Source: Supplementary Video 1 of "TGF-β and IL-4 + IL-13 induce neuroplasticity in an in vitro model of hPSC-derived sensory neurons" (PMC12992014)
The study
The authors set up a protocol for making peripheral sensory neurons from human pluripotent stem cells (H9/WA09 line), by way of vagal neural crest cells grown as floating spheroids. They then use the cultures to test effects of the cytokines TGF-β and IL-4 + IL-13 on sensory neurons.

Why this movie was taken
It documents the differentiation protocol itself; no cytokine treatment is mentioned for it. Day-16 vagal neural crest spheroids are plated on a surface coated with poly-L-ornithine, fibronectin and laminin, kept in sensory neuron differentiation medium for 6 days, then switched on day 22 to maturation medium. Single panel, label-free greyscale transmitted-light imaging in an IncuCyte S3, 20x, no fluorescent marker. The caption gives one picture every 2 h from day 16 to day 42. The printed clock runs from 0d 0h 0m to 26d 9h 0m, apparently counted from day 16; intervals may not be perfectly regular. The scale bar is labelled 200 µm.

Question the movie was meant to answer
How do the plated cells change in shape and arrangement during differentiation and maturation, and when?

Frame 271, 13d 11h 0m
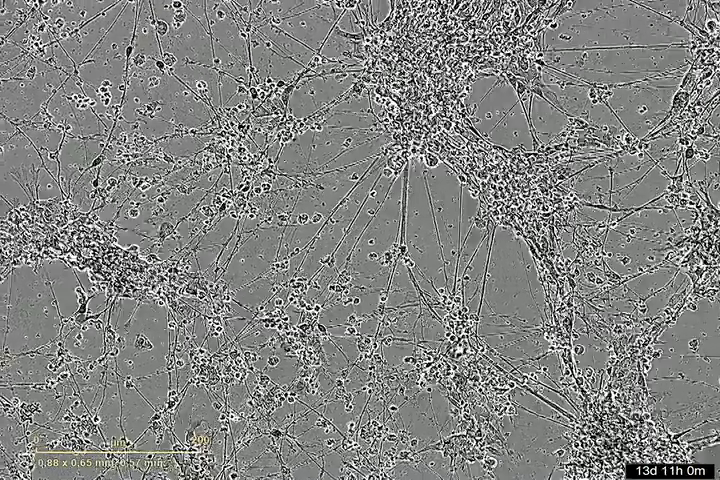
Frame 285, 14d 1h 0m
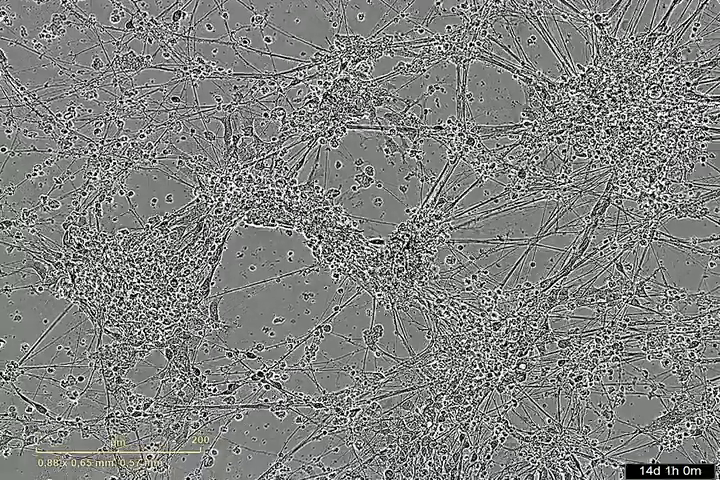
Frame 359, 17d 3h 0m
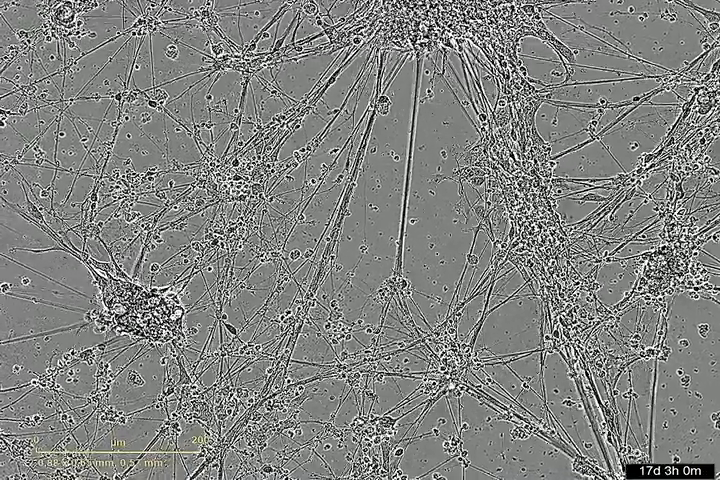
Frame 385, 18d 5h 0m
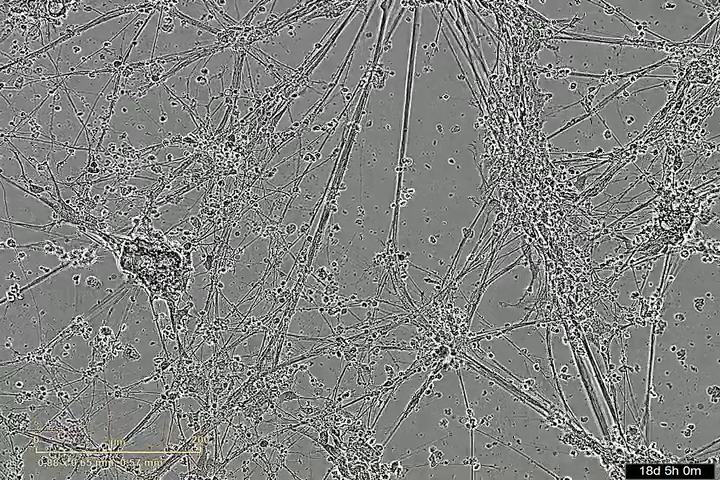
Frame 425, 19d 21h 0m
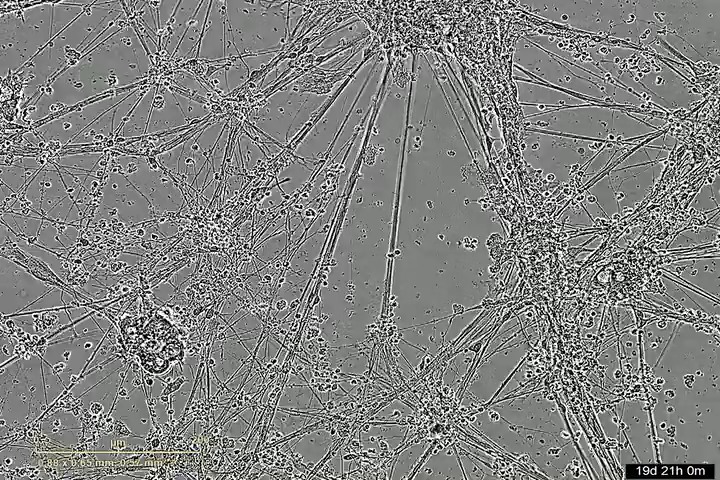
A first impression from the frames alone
One neurite-like cable roughly triples in length as its upper hub retreats, without visibly thinning or breaking. Seen: the cable measures about 120 µm at 13d 23h, 285-290 µm at 17d 3h and about 380 µm at 26d. It stays straight and stout while the upper mass withdraws and the foot and lower node hardly move. Known: axons under tow can add material along the shaft, and stretched rat sensory axons tolerate much faster towing (PMC4532915). Inference: this may be spontaneous towed growth driven by the ganglion-like hub itself, a self-generated version of the lengthening of nerves as a body enlarges. Sliding or splicing of overlapping neurites, or paying out of neurite stored in the hub, could give the same length. The second patch interrupts the record for 31 h.

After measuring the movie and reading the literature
Nerve cable lengthens as its cell cluster compacts
In one dish of human sensory neurons, one straight nerve cable became about three times longer over 12 days while the edge of the cell cluster at its upper end drew inward; where along the cable the extra length arose could not be settled.

What could not be tested comes first. The movie has no label, no measure of tension and no cutting, and only one cable (1 of 1, one field) could be followed. During its fastest lengthening no reliable marker sits on the shaft. The cause and the place of growth therefore remain open.

The lengthening itself is seen. A straight cable joins a large cluster of human sensory neurons at the top of the field to a small foot cluster in the middle. Fixed debris in the bare patch aligns the frames despite repeated stage jumps. In that frame the foot barely moves while the hub edge recedes. The cable measures about 115 µm at 13d 23h, 179 µm at 15d 7h, about 285-290 µm at 18d and about 365-370 µm at the end. The interruption shows another view; landmarks on both sides of it share an offset that puts the old foot on the new one.

Two parts of the original account change. The cable is a fascicle: strands split and rejoin between frames 392 and 452, and the paper's stained cultures show similar bundles. And the hub does not retreat as a body. Over 15 h, its lower margin moved up in 13 of 15 blocks while deeper cells moved slightly down in 14 of 20 (a check agrees). It is compacting.

Where the length comes from is uncertain. A bead on or beside the cable held its place at 5 of 5 time points over 48 h, while uniform stretch would have moved it about 8-9 px. That leans towards fibre being exposed or added at the hub end. But the bead may be stuck to the plate, its track fails after frame 443, and a second marker is reliable only when the hub hardly moves. A texture-flow test failed its own control at low contrast, and a neighbouring cable gave no usable marks. Constant calibre is not shown: the phase halo limits the width measure.

The paper uses the movie for axon sprouting and development and, in the passages read, does not report this. Internally driven movement of aggregates with stretch-growth of bundles is already described (PMC10999686), as is network lengthening by explant contraction (PMC5478281). The rate here, about 2 µm/h, is far below experimental towing. I judge it one sound but ordinary human-cell example of a known kind. Sparse labels or photobleached marks near and far from the hub would decide the mechanism.

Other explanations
1. Growth distributed along the shaft under towing (first reader). For: threefold length, no visible thinning. Against: the bead over 48 h. The texture test is inconclusive: synthetic texture recovered at 6-10 grey levels in most windows but not at 3; an earlier lag correlation peaked at zero shift, but so did the substrate beside the cable. About 25%.
2. Fibres sliding past one another, or fibres joining. For: several strands split and rejoin. Cannot be excluded without sparse labels. About 20% as main source.
3. Stretch with thinning. Width is halo-limited, so a 1.7-fold thinning offset by joining fibres could be missed. About 5%.
4. Stage artefact or a different cable after the gap: rejected. Under 3%.

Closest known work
Nearest: PMC10999686 (passages opened). Same: internally generated forces move neuronal aggregates and stretch-grow axon bundles without external pulling. Differs: rat cortical and DRG aggregates in 3D micro-columns; whole aggregates move.
PMC5478281 (passages opened). Same: spontaneous explant contraction pulls the axon network and increases its length. Differs: mouse olfactory explants, much shorter, focus on unzippering.
PMC3904852 (passages opened): neurite tension gathers locust neurons into clusters joined by thick bundles; no single bundle followed.
PMC4532915 (passages opened): review of towed growth, up to about 400 µm/h; here about 2 µm/h.
PMC11352057 (abstract only): human sensory nerve organoids with long bundles.
PMC2717249: not available.
Left as new: only the example, one fascicle in a flat human vagal-crest-derived sensory culture followed over 12 days, with its hub seen compacting.

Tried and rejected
Stage-jump artefact: rejected. Cable swap: rejected. Texture flow along the shaft: too insensitive. Lag correlation: contaminated by hub texture and debris. Mark at y about 155: substrate debris. A neighbouring cable on the left searched for moving marks to give a second case: its kymograph shows only stationary lines and is uninformative, so n stays 1. Long bead and clump tracks claimed in my first draft (to frame 581): withdrawn, since tracking holds only for 395-443 and 514-574. The draft's claim that the bead follows the cable sideways rested on points where bead identity is uncertain: withdrawn. Automatic hub edge after about frame 450 was fooled by a cell clump. Crystal tracking at 237-281 scored 0.2-0.54 and was not used.

